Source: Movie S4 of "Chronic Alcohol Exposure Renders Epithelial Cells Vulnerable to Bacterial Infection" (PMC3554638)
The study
The authors grow Caco-2 human intestinal epithelial cells with 0.2% (v/v) ethanol daily for about two months, or with 0.2% water as control. They then challenge confluent monolayers, intact or wounded, with various pathogenic bacteria.

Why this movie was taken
It belongs to the wound-model series, in which each bacterium is tested on scratched monolayers. A linear wound was made with a plastic pipette tip, the debris was washed off, and Listeria monocytogenes (EGD strain) was added at a multiplicity of infection of about 5. Left panel: Control (water-treated); right panel: EtOH (long-term ethanol). The vertical cell-free band in each panel is the wound. Transmitted light (DIC according to the methods), greyscale, with no fluorescent marker. One frame every 15 min; the printed clock runs from 0 to about 15 h. No scale bar; the caption gives 200× magnification but the methods give 100× for wound assays.

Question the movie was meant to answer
How do the wound and the surrounding monolayer change over time with L. monocytogenes present, and do the control and ethanol-treated cells differ or not?

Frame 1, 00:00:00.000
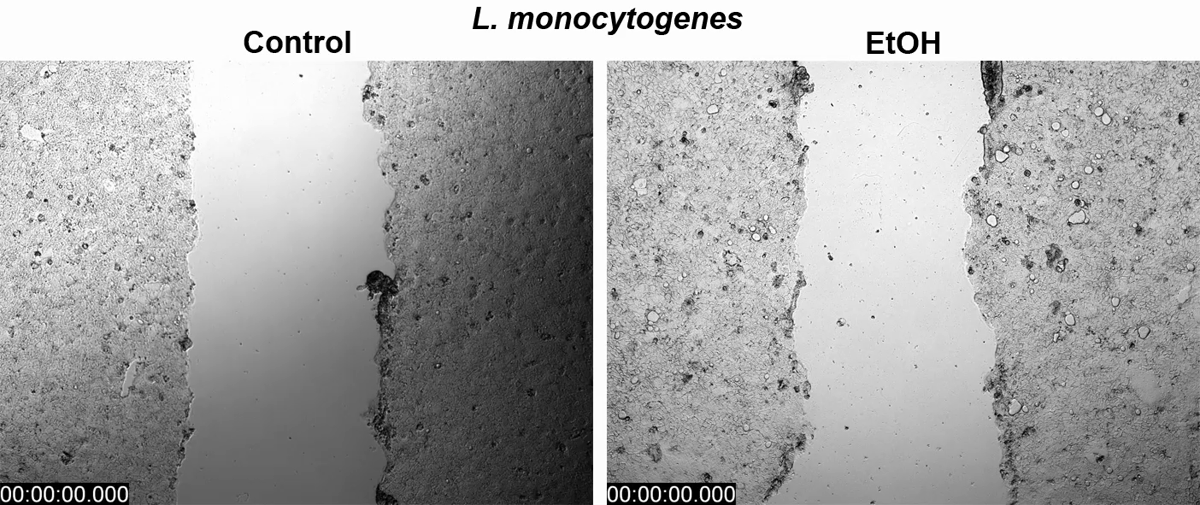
Two sheets of Caco-2 intestinal epithelial cells have just lost a strip of tissue, and the cells bordering each gap now have a free edge in place of neighbours. In an intact Caco-2 sheet, tight junctions and E-cadherin adherens junctions seal cell to cell. After scratching, edge cells typically extend Rac- and Arp2/3-driven lamellipodia and pull the still-attached sheet forward, while actomyosin tension keeps the margin coherent.

Listeria could exploit that edge: in other work, its internalin A binds human E-cadherin, which is largely hidden below the tight junctions but becomes accessible where junctions are open. Internalised bacteria escape the vacuole with listeriolysin O and spread between cells by ActA-driven actin tails. The experiment asks whether infected sheets can still close the gap or instead lose cells, and whether two months of ethanol alters that balance.

At time zero both sheets are confluent up to ragged margins, where dark clumps are probably torn or rolled-up cells, and no broad lamellipodia are evident. The gaps are of similar width. The ethanol-treated sheet already contains more bright, rounded patches, possibly small gaps or fluid-filled domes, so this difference precedes any visible effect of infection. Individual bacteria cannot be identified at this magnification.

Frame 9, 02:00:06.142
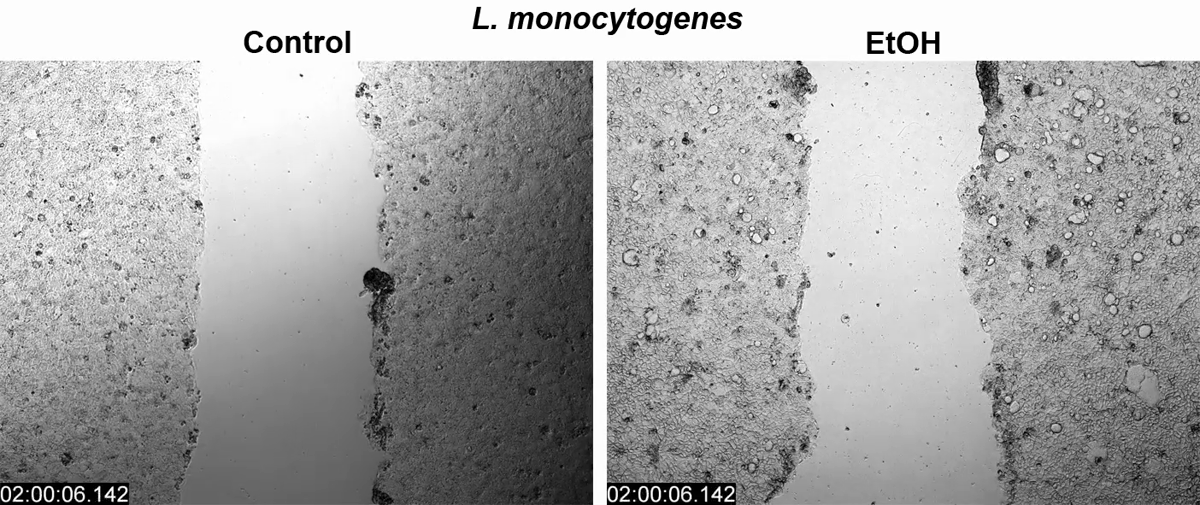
Both sheets have begun to close their wounds as coherent epithelia. The margins creep inward from both sides with no cells breaking away, narrowing the control gap by about 7% and the ethanol-treated gap by about 4% in two hours. The control edge also becomes smoother, probably because lamellipodia fill the notches while actomyosin tension evens out the front. The dark clump stays at the control margin and does not lead the advance. Within the control sheet, small clear slits shrink or disappear, suggesting that neighbouring cells spread to seal minor tears.

The ethanol-treated sheet differs mainly in its interior: rounded clear patches become larger and more numerous on both sides, and the cell outlines sharpen, though a focus shift may contribute. Enlarging domes, where still-sealed cells pump ions and water beneath themselves, are plausible; small openings or vacuoles remain possible.

In other work, Listeria can enter cells and escape the vacuole within this time, but no widespread rounding or detachment yet indicates infection damage. Closure this slow is not itself a sign of infection: the same paper's uninfected wounds (Movie S1) narrow by only about 3 to 5% in the first two hours.

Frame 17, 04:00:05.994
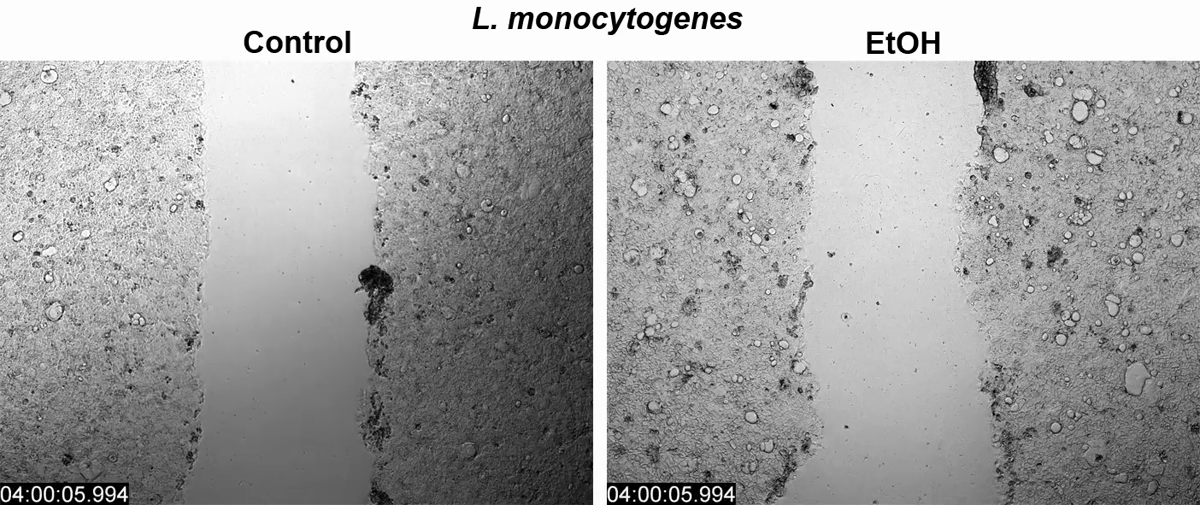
The control epithelium now develops the same kind of clear, rounded patches as the ethanol-treated one, so ethanol seems to change their timing or abundance rather than create them. In the control, the first sharp-rimmed circle stands out by about 2:15, more follow by 2:45, and several swell on both sides of the wound, some of them well behind the margin. Their smooth growth in place, with no detached cells nearby, favours trapped fluid, probably domes or large vacuoles, over torn holes. Infection is not needed to make them: uninfected wounded sheets in the same paper (Movie S1) form similar patches, also more in the ethanol-treated one, although there they become obvious only many hours later. Infection could still hasten them, or the batches may differ.

The ethanol-treated sheet had a head start: many of its patches persist and some enlarge, while the largest changes outline without clearly growing.

Both wound fronts advance only slightly but stay continuous. The ethanol-treated margins look thinner and less sharply bounded, probably from edge cells flattening as they spread, although focus may contribute. Neither sheet is visibly breaking down.

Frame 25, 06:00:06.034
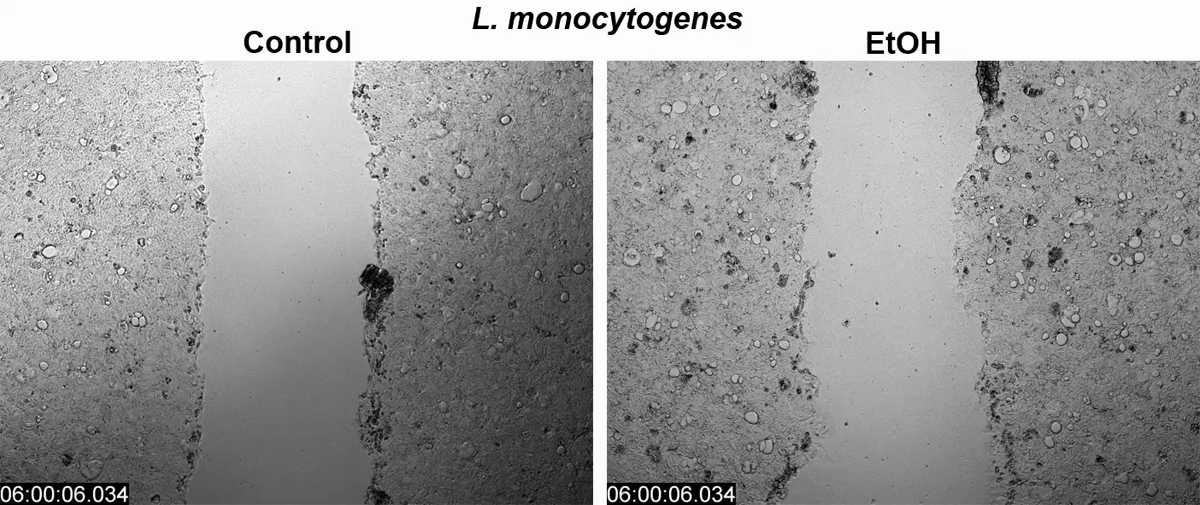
The patches in both sheets now behave like fluid domes that fill and then drain, which strengthens the dome reading over torn holes or static vacuoles. In the ethanol-treated sheet, several of the largest lose their sharp rims and flatten: a cluster on one side is gone by 4:30, the largest one deep in the sheet loses its rim by about 4:30 and fades over the next hour, another collapses between 4:45 and 5:00, and a two-lobed one fades by about 5:45. No clear hole opens, but at several sites a pale, wrinkled patch is left, so the cells there may not have fully settled back onto the substrate. Fluid probably leaks out through briefly opened junctions or a lost cell. Slow swelling and shrinking is also described in other epithelial domes (PMC10690596).

The control sheet also shows turnover: a faint patch sharpens and enlarges far behind the margin, while others subside. Ethanol thus does not seem to prevent filling or draining, and the two sheets look more alike. Infection could loosen junctions, but this cannot show it.

Both wound fronts have nearly stalled. The control margin looks darker and more beaded, perhaps because edge cells are thickening or rounding, but neither sheet retreats clearly or breaks up.

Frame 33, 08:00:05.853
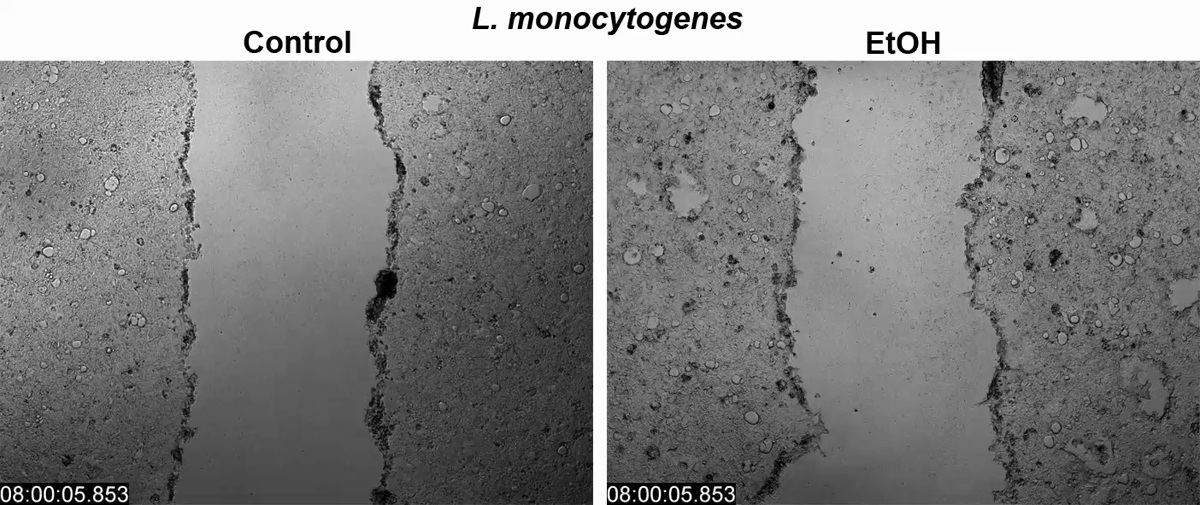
Both epithelia switch from stalled closure to retraction, and the ethanol-treated sheet also tears internally. The control's edge gives way first: one stretch above the dark clump pulls back from about 6:30 to 7:15, and by 8:00 both control margins have retreated as dark, compact rims, so the gap is back to its starting width. The ethanol-treated margins follow from about 7:15 and by 8:00 have lost most of their earlier advance. Edge cells are probably losing substrate grip while actomyosin contracts the still-joined sheet, so the margin bunches up rather than scattering as single cells.

In the ethanol-treated sheet, a ragged hole opens well behind the wound around 7:00, and about seven more follow on both sides by 8:00, exposing bare substrate. Most lie exactly where a dome had collapsed earlier, while domes that stay inflated do not tear. Cells once lifted off by fluid are probably the most weakly attached. The control opens a single, smaller hole by 7:45 to 8:00. Spiky strands at one lagging ethanol-treated corner are probably retraction fibres.

Listeria damage fits: in other work, listeriolysin O forms pores in Caco-2 cells and slowly compromises the monolayer (PMC4472510). Bacterial overgrowth spoiling the medium could contribute; neither is resolved here.

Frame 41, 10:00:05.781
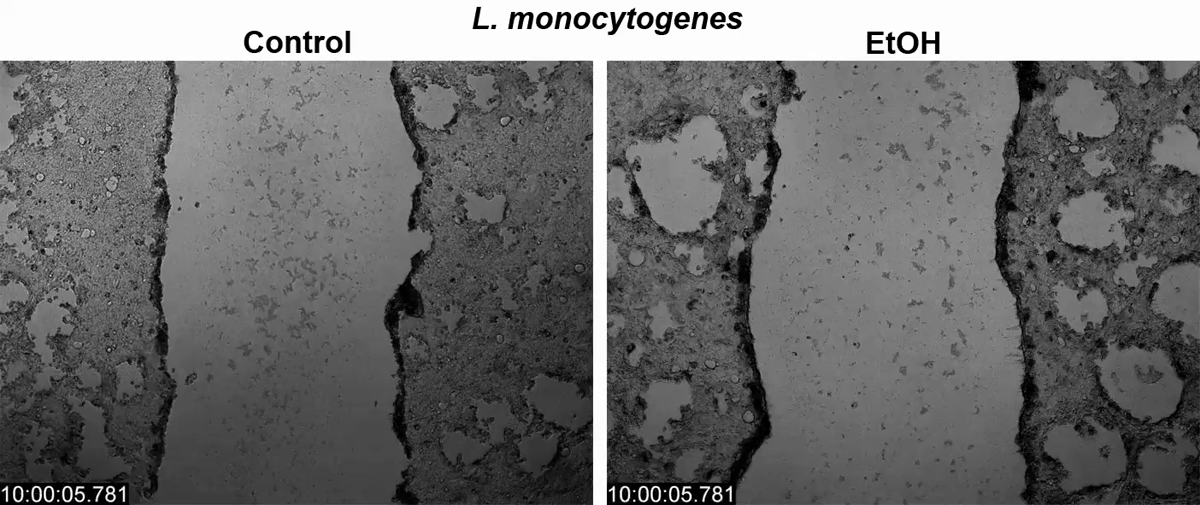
Both epithelia are now pulling apart under their own tension. In the ethanol-treated sheet, the 8-hour tears widen steadily into rounded openings with thick dark rims, and one beside the wound leaves only a narrow bridge of cells. Cells losing substrate grip while still joined and contracting would round holes this way. New tears again include the site of a dome that had collapsed hours before. The lagging corner is drawn in and both gaps widen further, to about a quarter wider than at the start in the control and two fifths wider in the ethanol-treated sheet.

The control sheet follows: its first hole rounds up with a dark rim by 8:30, a few more open by 9:00, one of them where a dome had flattened, then many on both sides by 10:00, mostly smaller and more ragged. In this field the ethanol-treated interior fails earlier and further, but the control is not spared.

Across both bare wound beds, fine specks become flat, irregular patches that enlarge, especially after 8:45. They are probably Listeria microcolonies or aggregates, though cell debris could contribute. Growing bacterial load, with listeriolysin O or spent, acidified medium, would explain failure in both sheets; the movie cannot separate these.

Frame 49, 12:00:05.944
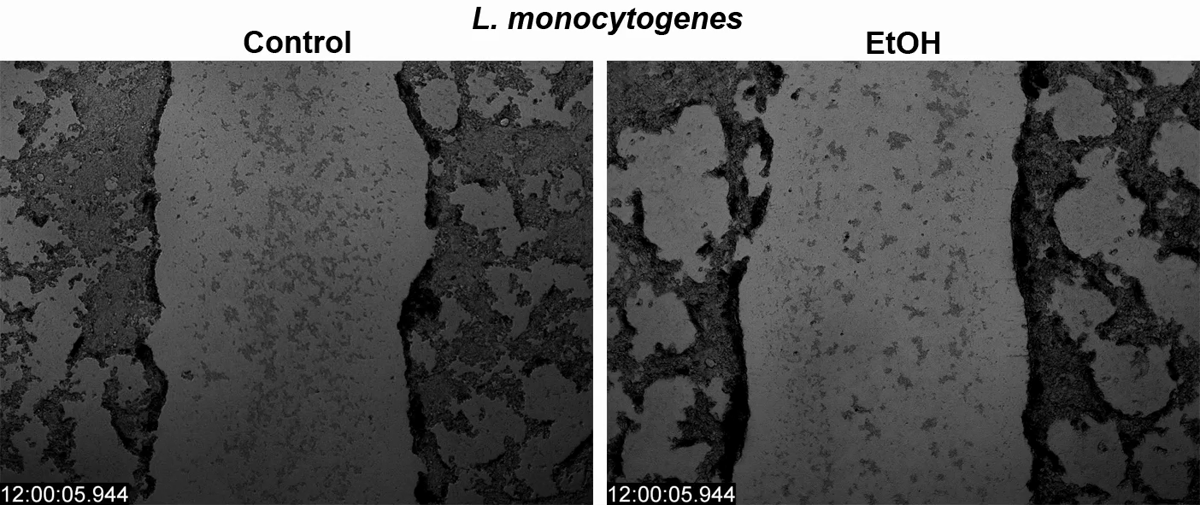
The control epithelium is now catching up with the ethanol-treated one, and both sheets are being reduced to strands between holes. Control holes spread and merge behind margins that move little, except where a notch on one side is drawn further back. Their ragged edges are beaded with small dark bodies, probably cells rounding up and losing contact with neighbours as well as substrate. New gaps also open through intact sheet close to the wound, by about 10:45.

The ethanol-treated holes expand with smoother, thick rims, and two fuse by 10:45. The bridge beside the wound thins and parts by about 11:45, joining hole to wound, as expected if tension concentrates on fewer attached cells. Some small domes vanish; sealed fluid compartments cannot survive loss of the cells around them.

The patches on bare substrate keep growing and fine specks multiply, also appearing inside holes, supporting bacterial growth over debris. Both fields dim, possibly from bacterial turbidity or a lighting change. Ethanol still looks like a head start on a shared failure.

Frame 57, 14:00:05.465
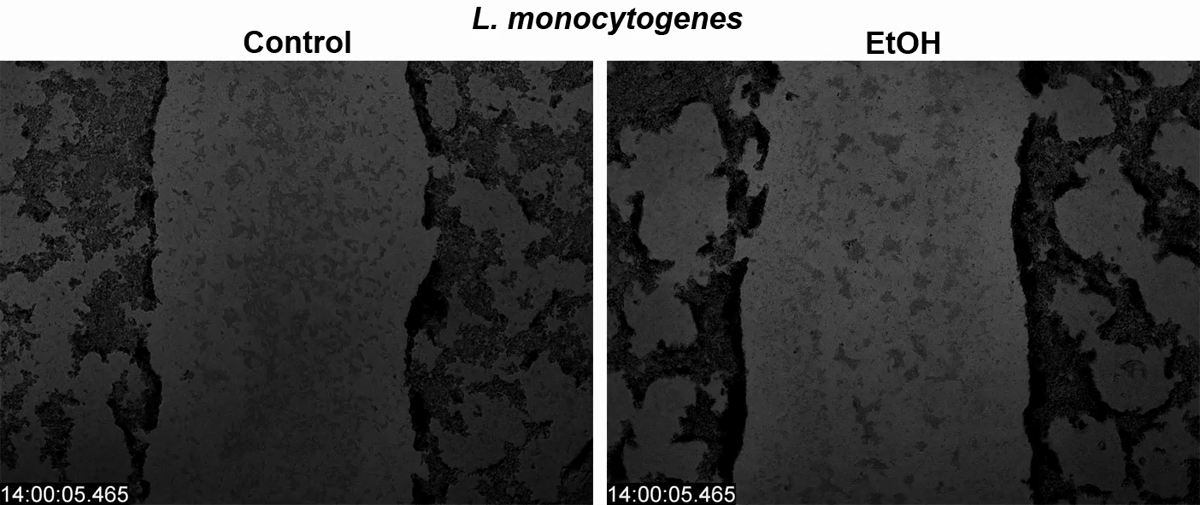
Both epithelia keep losing cells, but the large-scale recoil has nearly stopped. The wound margins barely move in two hours, so tension is probably spent or the cells too damaged to contract.

The control is now losing more ground: its ragged holes erode outward and merge into channels, cutting the sheet into islands, and the dark rim breaks on both sides of the wound. Its beaded edges suggest loss of individual cells or small groups rather than sheet contraction. In the ethanol-treated sheet, most large holes change little, although by about 12:45 the rim beside one parts and opens it to the wound, and the remnants of the earlier bridge thin. The control is thus narrowing ethanol's head start.

On the bare substrate, patches broaden and blur as fine specks fill the spaces between them, as expected of bacteria growing into a lawn. Both fields darken steadily, which fits rising bacterial turbidity, though a lamp change is not excluded.

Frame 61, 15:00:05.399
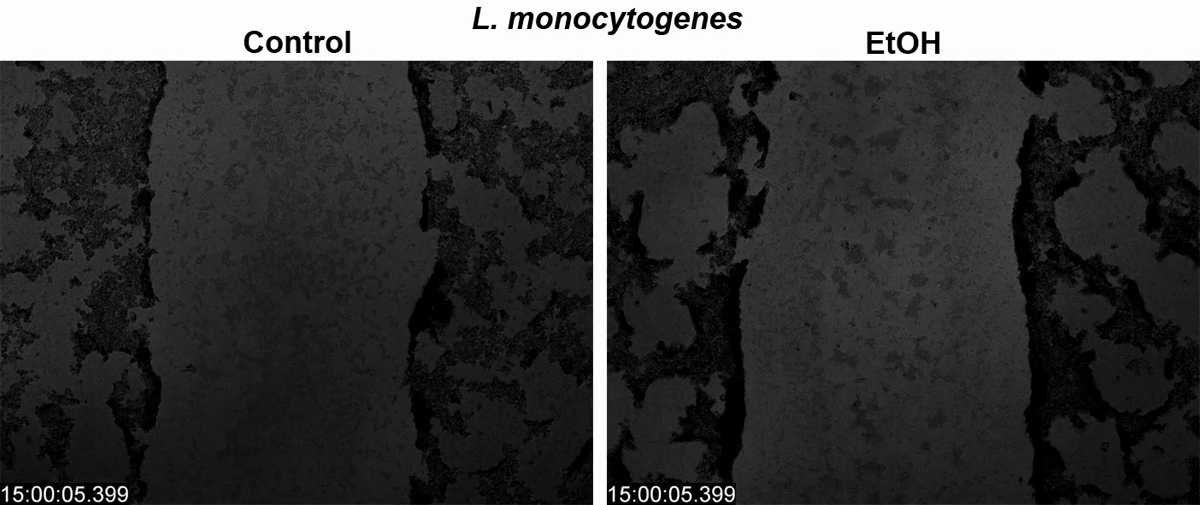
Both epithelia are now nearly inert remnants: over this last hour, the wound margins, thick rims and strands between holes hold almost the same positions. The ethanol-treated holes neither widen nor close, while the control's ragged islands wear back only slightly at their edges. Recoil has stopped and no edge spreads back over bare substrate, so the remaining cells are probably dead or too injured to contract or crawl. This movie has no viability marker, but in the paper's intact Listeria-infected monolayers (Movie S7) many remnant cells take up propidium iodide by this time.

Bacterial growth probably continues. On the bare wound beds, patches stay in place; in the control they lose contrast against a finer, more even grain, as expected when microcolonies merge into a lawn, while the ethanol-treated bed keeps more distinct patches. Further dimming fits turbidity: Movie S7 darkens similarly, whereas uninfected wounds (Movie S1) do not.

Overall, neither sheet closes its wound. Uninfected wounds keep narrowing over the same 15 hours without tearing, so the bacteria probably cause the collapse, by direct damage or spoiled medium. Ethanol-treated cells tear earlier and into larger holes here, but in Movie S7 the control tears first, so the order cannot be assigned to ethanol.

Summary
Two wounded Caco-2 sheets start to close, then collapse while *Listeria* is present. Edge cells joined to their neighbours advance together, narrowing the gaps by about 12% (control) and 7% (ethanol-treated) by 4:00 before stalling between 5:00 and 6:30. Meanwhile, rounded patches swell and some flatten, as expected of domes filled by ion-driven fluid transport. The ethanol-treated sheet has more from the start.

The control front retracts from about 6:30, the ethanol-treated front from about 7:15. Between 7:00 and 8:00 the ethanol-treated sheet opens about eight ragged interior holes; the control opens one small hole by 8:00 and more from about 8:45. By 12:00 both gaps are wider than at the start, and the sheets are networks of remnants with dark, thick margins. Probably cells lose grip on the substrate while actomyosin contracts the still-joined tissue. Large-scale recoil fades by 14:00, and little moves at 15:00. Patches growing on bare substrate after 8:45, blurring into fine grain in the control, are probably bacterial colonies merging, though individual bacteria are unresolved.

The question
The movie answers partly. It clearly shows the time course: modest closure (0:00 to 4:00), retraction (8:00), widespread loss of sheet integrity (12:00) and near-stasis (15:00), with neither wound healing. Uninfected wounds in the same paper (Movie S1) keep narrowing without holes over the same time, so collapse follows infection rather than scratching or imaging. They do not tell direct *Listeria* damage from medium spoiled by bacterial growth.

It also shows a difference in this field: the ethanol-treated interior is perforated earlier and more widely, although the control's wound edge retreats first. By 12:00 both are extensively perforated. One field per condition and an unequal start at 0:00 prevent attributing this firmly to ethanol. In the paper's intact monolayers with *Listeria* (Movie S7) the order reverses: the control tears first and further, and its caption calls ethanol-treated cells less susceptible. Any ethanol effect may therefore depend on wounding, or vary between fields.

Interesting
At least five of about eight ethanol-treated holes at 8:00 open where a dome collapsed one to four hours earlier, and one early control hole does too. Two nearby domes that stayed inflated did not tear. Collapsed domes may leave cells poorly reattached. Confidence is moderate, because domes are numerous and a few holes have no visible dome before them. Track every dome to its fate, compare with chance overlap, and suppress domes with ouabain, checking toxicity.

Ethanol-treated holes become rounded with thick rims, whereas most control holes are ragged and beaded. This form probably follows when a sheet fails rather than ethanol: the first control hole here is also rounded, and in Movie S7 the early-failing control has the smooth, thick-rimmed holes and the late-failing ethanol-treated sheet the ragged ones. In that movie's control, holes open before their rims take up propidium iodide, so detachment seems to precede membrane failure. Image E-cadherin, vinculin and a death dye, with and without blebbistatin.

At 12:00 colonies in both wound beds are sparse beside the margins, roughly in the strips uncovered by retraction. Colony density may record how long substrate has been bare, although settling or flow could contribute. Confidence is moderate. Use GFP-*Listeria*, comparing wild type with listeriolysin-deficient bacteria and gentamicin treatment to separate extracellular growth and toxin from intracellular infection.

